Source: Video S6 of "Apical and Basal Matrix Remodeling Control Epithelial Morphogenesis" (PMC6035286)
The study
The authors image wings, legs and halteres of Drosophila in the first hours after puparium formation (APF), live in culture and in fixed samples. They examine cell shape, the extracellular matrix and Myosin-II to ask how these epithelia acquire their form.

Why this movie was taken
It is a higher-magnification view of the entire wing, to accompany a lower-magnification movie and close-ups of small groups of cells. The wing disc expresses E-cadherin-GFP, which marks cell junctions and so outlines the apical surface of each epithelial cell; signal appears dark on a light background. No treatment is listed. The wing was dissected and cultured ex vivo in insect medium with ecdysone and insulin, and filmed by confocal microscopy from 4 h 30 min APF. Single panel, apical sections. The printed clock runs from 00:00 to 00:50 (read as h:min), with about 5 min between frames. Scale bar 50 µm.

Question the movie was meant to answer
Does the outline of the wing change over this period, and what happens to the shape, size and arrangement of its cells?

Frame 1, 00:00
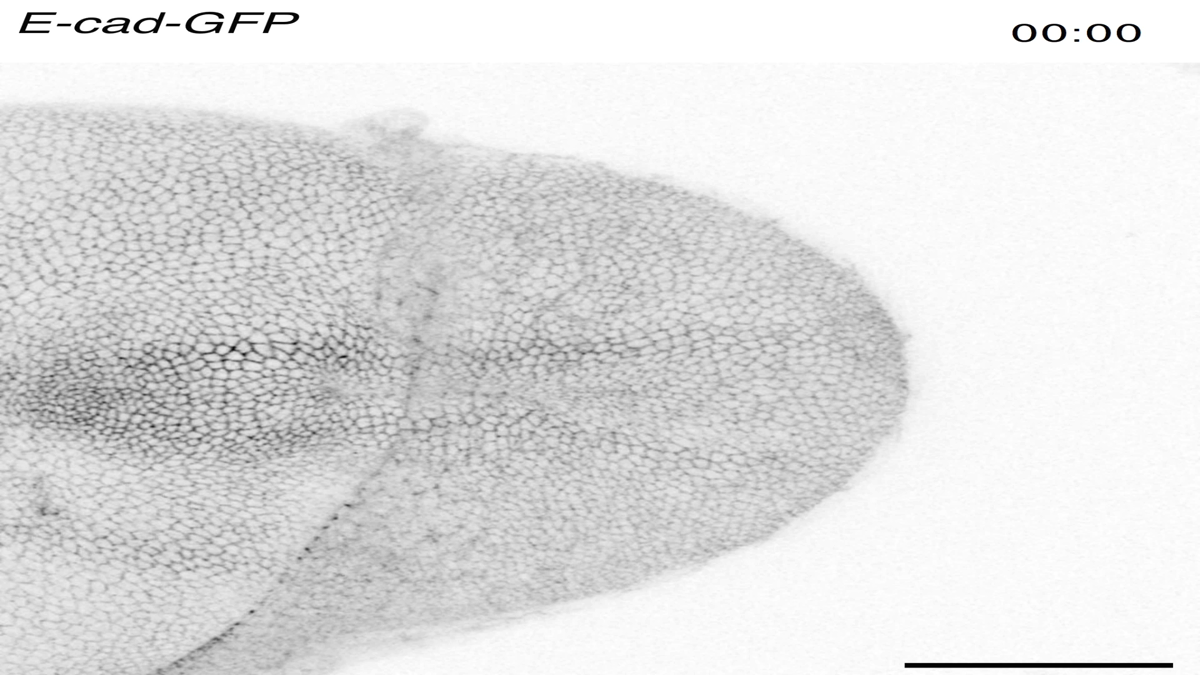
This is a Drosophila wing early in metamorphosis, when ecdysone is turning the larval disc inside out into an appendage. The wing pouch, a single epithelial sheet, has folded at its future margin into apposed dorsal and ventral surfaces, and we look down on the apical side of one of them. E-cadherin joins neighbouring cells at their adherens junctions, where it couples to actomyosin. At about this age, proteases remodel the matrix on the apical and basal faces of the sheet, and the thin peripodial epithelium that enclosed the disc is shed (PMC7063672, PMC11637009). The wing could therefore reshape through cell flattening, elongation, neighbour exchange or division, while also slipping out of this covering.

The blade still seems to be partly wrapped. Its distal half looks hazier beyond an oblique, ragged rim, yet two longitudinal E-cadherin-rich bands run on beneath that rim toward the rounded tip. One blade therefore probably continues under a translucent hood, most likely the last of the peripodial epithelium, though a fold cannot be excluded from one frame. The blade cells are tightly packed with apices only about 3 µm across, as expected if they are still tall and columnar, though apical sections cannot show height. Many look mildly elongated along the proximodistal axis, but the frame itself appears stretched that way. The bands may be prospective veins or shallow ridges.

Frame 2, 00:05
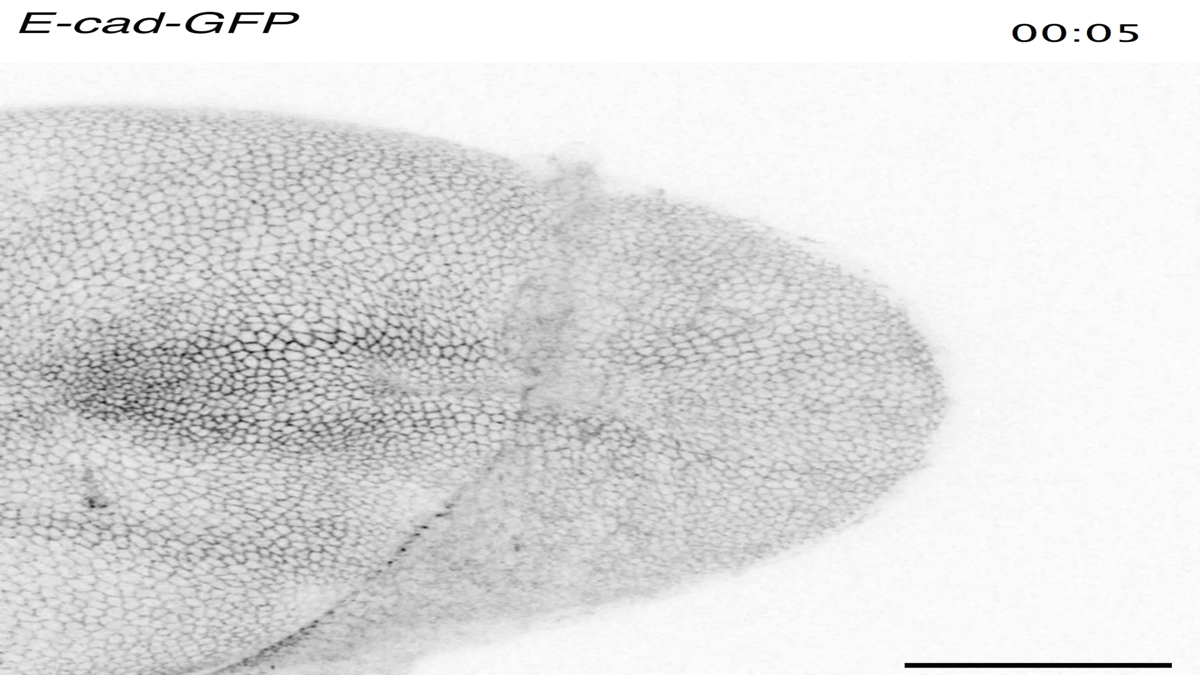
The hood is slipping off the blade toward its tip. Its rim moves roughly 20 µm distally while the blade cells on either side of it move only about 9–12 µm, so the rim travels some 10 µm over the epithelium. A row of cells seen dimly just beyond the rim at the start now lies clear on its proximal side, with the same pattern of junctions. The cells were therefore uncovered where they stood, not made or unrolled from a fold. In other work the peripodial epithelium leaves the wing at about this age in one collective motion (PMC7063672); myosin-driven retraction, as shown for the peripodial layer of the leg (PMC6589077), would be a plausible motor, but myosin is not visible here.

Most of the blade's movement is bodily drift. The tip advances only about 6–7 µm, less than the cells behind it, and the end looks slightly more tapered. The part still covered may be squeezed or curled by the hood, although tilt would look similar.

E-cadherin outlines stay continuous across the rim, and the uncovered cells remain small. Neighbour exchange and cell expansion cannot be judged over this jump.

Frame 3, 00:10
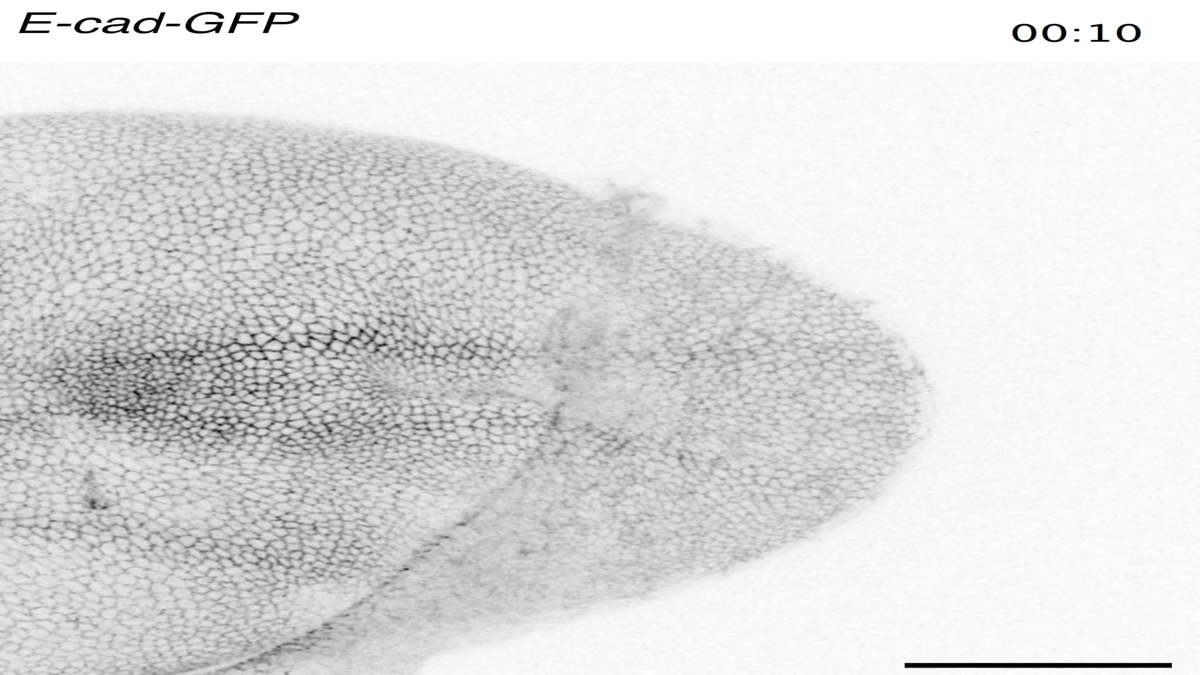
The hood keeps creeping distally over a blade that is now almost still. The rim advances another 6–7 µm, while blade cells on either side of it shift by only about a micrometre along the proximodistal axis. Drift cannot explain this step, and no fold is opening: the rim simply uncovers the next few cell rows.

The covered end meanwhile changes shape. The tip retreats about 3–4 µm, and the distal blade narrows by about a tenth, mainly because one flank moves inward. A hood that is tightening as it gathers toward the tip would squeeze the soft epithelium in this way, and a tip curling out of the apical section would give a similar picture. Wispy material where the rim meets the flank advances with it, as expected for the torn or folded edge of a thin sheet.

Uncovered cells show no clear apical expansion, so displacement of the covering and bending of the whole tip outweigh any cell-shape change that can be resolved.

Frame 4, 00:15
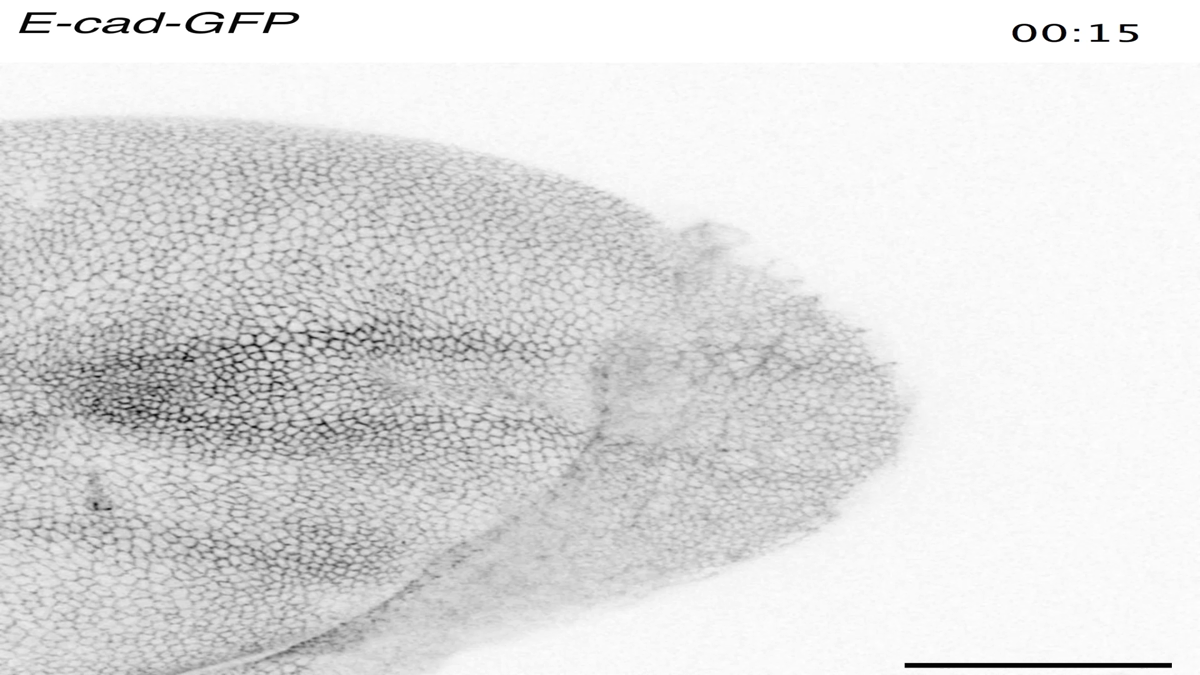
The hood continues to peel distally, and the blade beneath it does not extend. The rim moves about 8 µm, whereas blade cells proximal to it shift by less than a micrometre and, closest to the rim, move very slightly backward. The uncovered area therefore grows by exposure and not because the sheet stretches or gains cells. The rim advances faster along one flank than at the centre, so the covering is coming off obliquely.

The tip retreats another 3 µm or so, and the covered end narrows again by several per cent. About 55 µm of blade is still under the hood. Junctions there look doubled and blurred in places, with a sharper oblique line of E-cadherin-rich contacts, as would be expected where two cell layers overlap or the squeezed blade buckles. Compression by the hood fits these changes, but the force itself is not visible.

The uncovered cells keep compact, continuous outlines, and no division or neighbour exchange can be identified across this interval.

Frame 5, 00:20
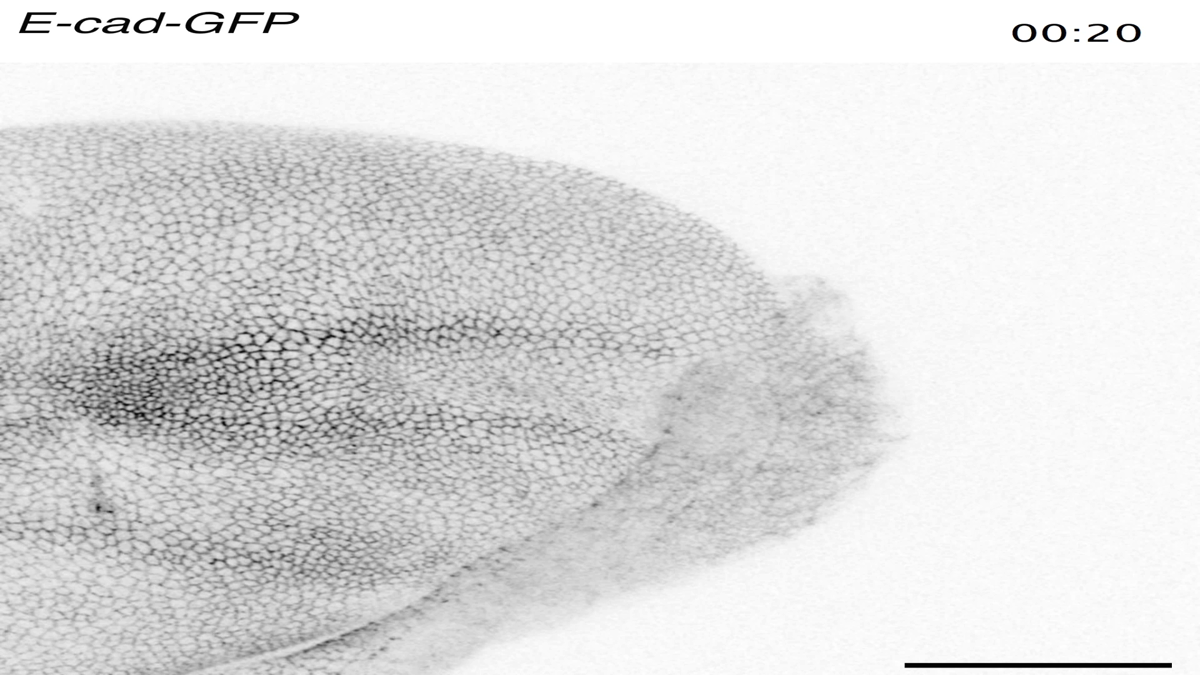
The hood is close to coming off, and the part of the blade it has released springs outward. The rim advances about 11–12 µm at the centre and roughly 20 µm along one flank, faster than before. Blade cells on that flank, just behind the rim, shift outward and about a micrometre proximally, so the uncovered shoulder bulges while the interior near the hinge stays put. This is how a sheet held in by a tight cover would behave once the cover passes, though that constraint is inferred.

The cells at the shoulder have compact, continuously outlined apices, and interior cells show no obvious widening, so the added visible area is tissue uncovered by the rim. The longitudinal E-cadherin-rich bands now run clear almost to the rim.

Only some 40 µm at the tip remains covered. Its outline recedes another 2–3 µm, and its junctions form a dense, blurred network, probably the gathered hood overlying a compressed or curled blade tip. Wispy material at the shoulder moves with the rim, as part of the covering would.

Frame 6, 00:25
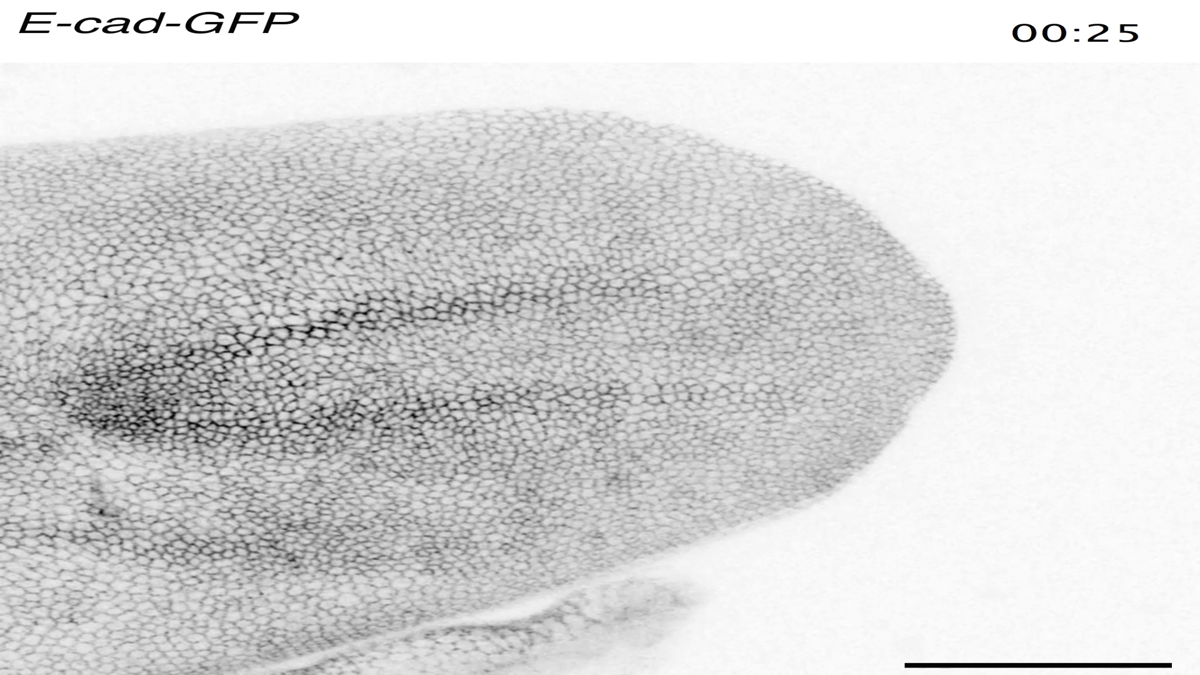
The hood comes off within this one interval, and the distal blade springs open. The covering is gone from the tip. The blade end advances about 9–10 µm, beyond any earlier position, and broadens by roughly a third near the tip, while tissue at the hinge side barely moves. The mid-blade swings sideways and slightly back, by a few micrometres. The two E-cadherin-rich bands, probably prospective veins, now run on uncovered toward a smooth, rounded margin.

Newly clear distal cells have small, compact apices in continuous rows. Division or neighbour exchange could hardly change the outline so much in five minutes, so an existing sheet that had been squeezed or curled has probably recoiled when its cover slipped free. Removal of the peripodial epithelium as one collective motion is known for the wing at this age (PMC7063672); dissection or movement in culture could have helped here.

A crumpled flap now lies along one flank, across a cleft. The outlined cells in it have apices more than twice the area of those at the neighbouring blade margin, as flatter peripodial cells would. It is most likely the shed hood, still attached proximally.

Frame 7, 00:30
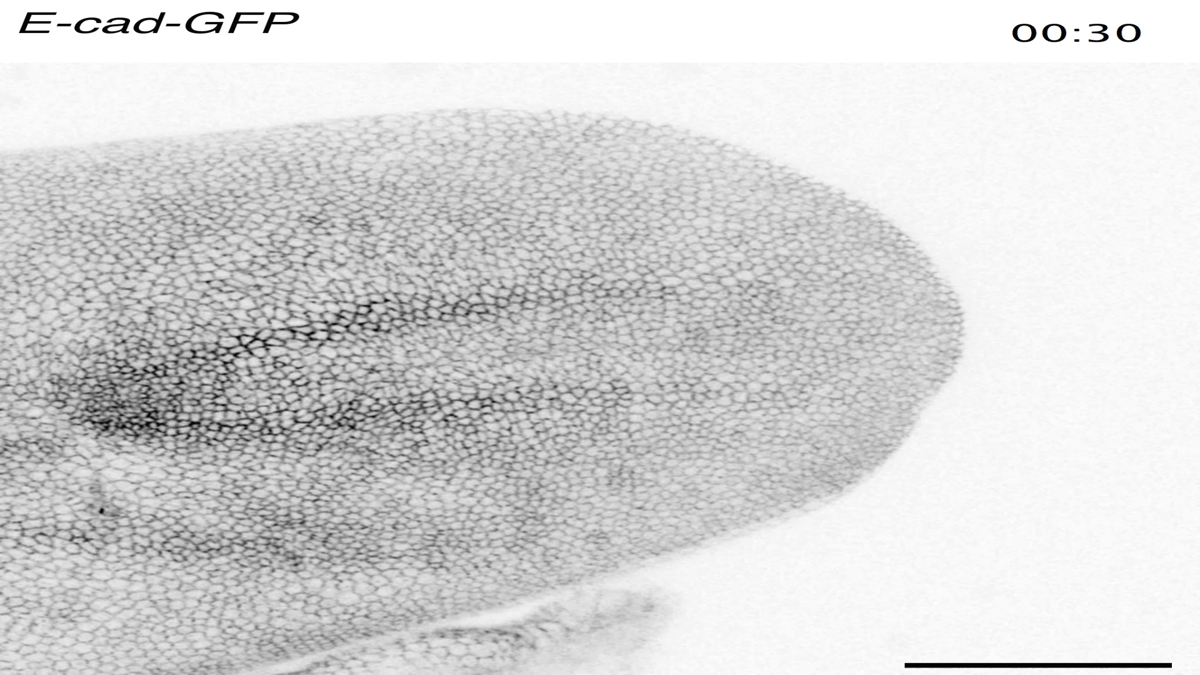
The freed blade settles after its recoil, and a slower deformation of the tissue itself becomes visible. Its tip advances only about 1.7 µm, and the hinge-side tissue hardly moves, but displacement rises steadily along the distal third, from under 1 µm at mid-blade to nearly 2 µm close to the tip. Cells behind the margin move almost as much as the margin does, so the distal sheet lengthens by about 3% and is not merely turning into view at the rim.

Apices nearest the tip widen by several per cent, while those farther back barely change. Relaxing curvature after the release could contribute, because a surface turning toward the imaging plane also looks wider. One distal shoulder fills out slightly. Nearer the hinge the tissue draws together across its width by about 2–3%, which is compatible with early narrowing, although a slight roll of the wing would look similar.

The flap recedes proximally by up to 6–7 µm while the blade does not, so the shed covering is retracting independently. Junctions of the blade stay continuous, and no division is resolved.

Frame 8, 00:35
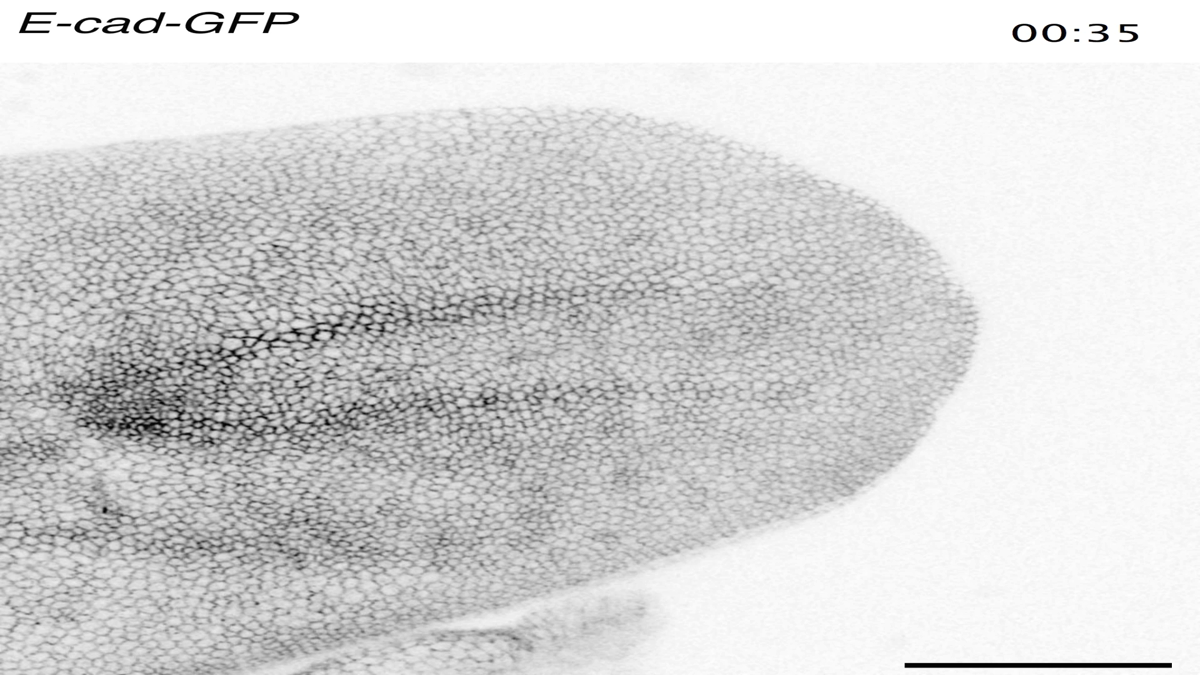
The distal blade keeps lengthening while its proximal part draws in slightly. The tip advances about 3 µm. Hinge-side tissue drifts only about half a micrometre, mid-blade cells move about 1 µm, and cells near the margin move just over 2 µm. This gradient means another 3–4% extension spread through the distal third, so the gain does not come only from epithelium turning into view at the rim. The distal contour also fills out beside the tip.

Distal apices are widening gently with the tissue: followed individually since 00:25, those nearest the tip are now about a tenth larger, whereas proximal ones are unchanged. That fits apical flattening or stretching of a once columnar sheet, but height is not visible and relaxing curvature may contribute. Cells keep their junctions, and no division or clear neighbour exchange is resolved.

The tissue nearer the hinge narrows by another 2%, continuing the previous step. Mild convergence is possible, though tilt is not excluded.

The flap recedes by a further 2–3 µm, more slowly than before, so retraction of the shed covering is tapering off.

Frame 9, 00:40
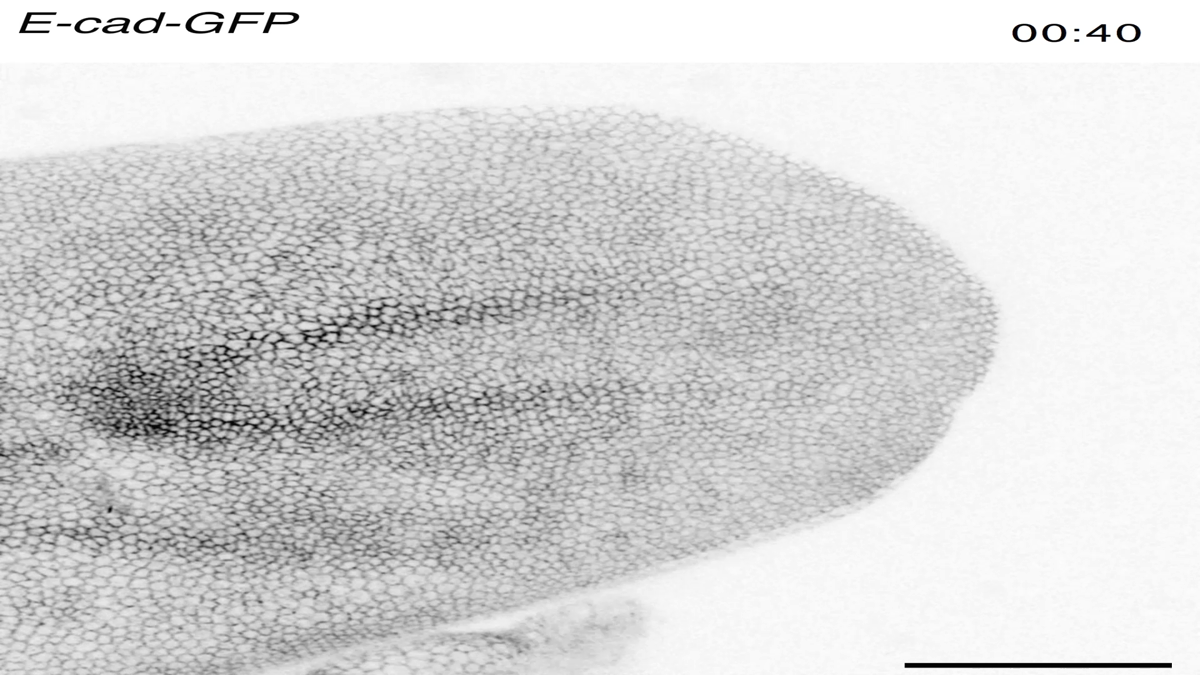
The blade keeps extending slowly, and the extra length is shared by the whole distal third. The tip advances about 3.7 µm against about 1 µm of drift near the hinge, with cells in the distal blade moving 2–2.5 µm and those close to the margin more than 3 µm. Because tissue behind the margin travels nearly as far as the margin, turning of the rim can account for little of this step.

Distal apices are enlarging as the tissue stretches: followed individually since 00:25, those nearest the tip have gained about 15%, and those a little farther back just under 10%, while proximal apices have not grown. Gradual apical flattening would do this, with relaxing curvature a possible contributor. Wide and compact apices remain intermixed. No division or clear neighbour exchange is seen.

A shallow dent beside the tip deepens, so the margin is not advancing evenly, perhaps because of local tension or residual curling. The tissue nearer the hinge again narrows slightly, by about 1.5%, with tilt still not excluded. The shed flap shifts back only another micrometre or two.

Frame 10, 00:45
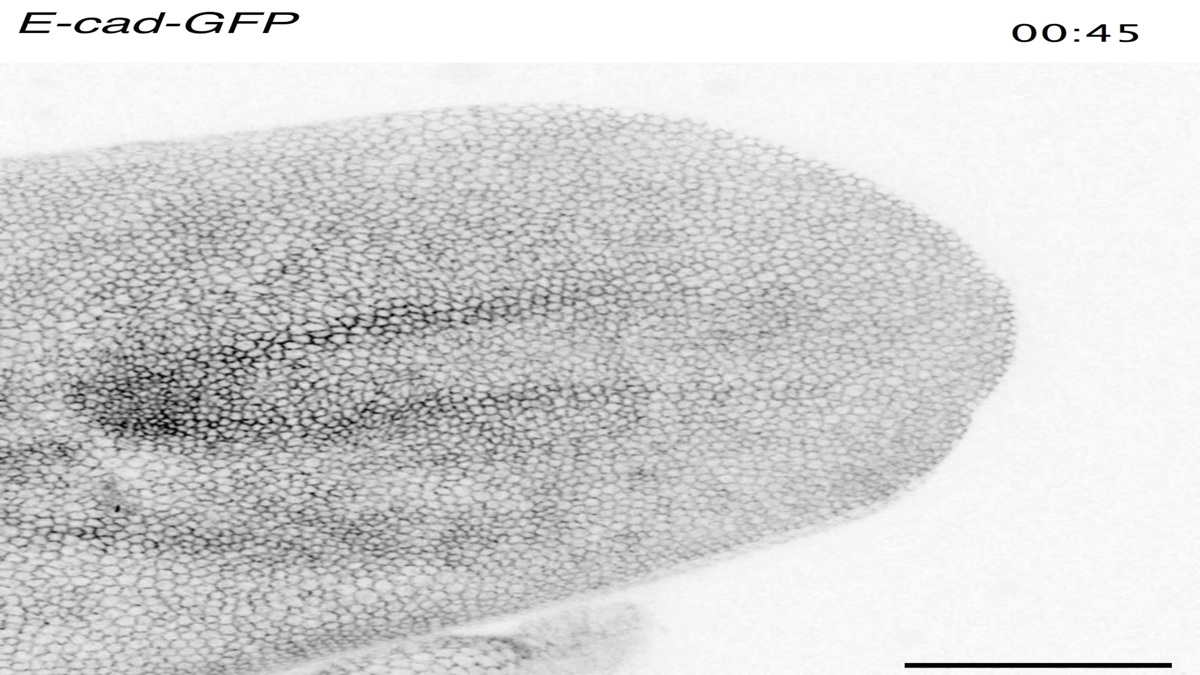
The blade keeps extending distally at a steady pace through stretching spread over its distal third. The tip advances about 3 µm, whereas proximal tissue shifts about 1.3 µm, mid-blade cells about the same, distal cells about 2 µm, and cells close to the margin roughly as far as the tip. This graded displacement continues the pattern of the previous steps and fits mild proximodistal strain, although the curved surface may still be turning somewhat into view.

Distal apices go on widening: followed individually since 00:25, those nearest the tip are now roughly a quarter larger and those a little behind them about 15%, against almost no change near the hinge. Growth of apices without visible division suggests that existing cells are spreading or flattening, which apical sections cannot confirm directly. Junctions stay continuous, and no clear neighbour exchange is resolved.

The flap's edge barely moves, so retraction of the shed covering has nearly stopped while the tip still advances. The proximal flank no longer draws in, and narrowing there falls below 1%, so the earlier convergence has faded.

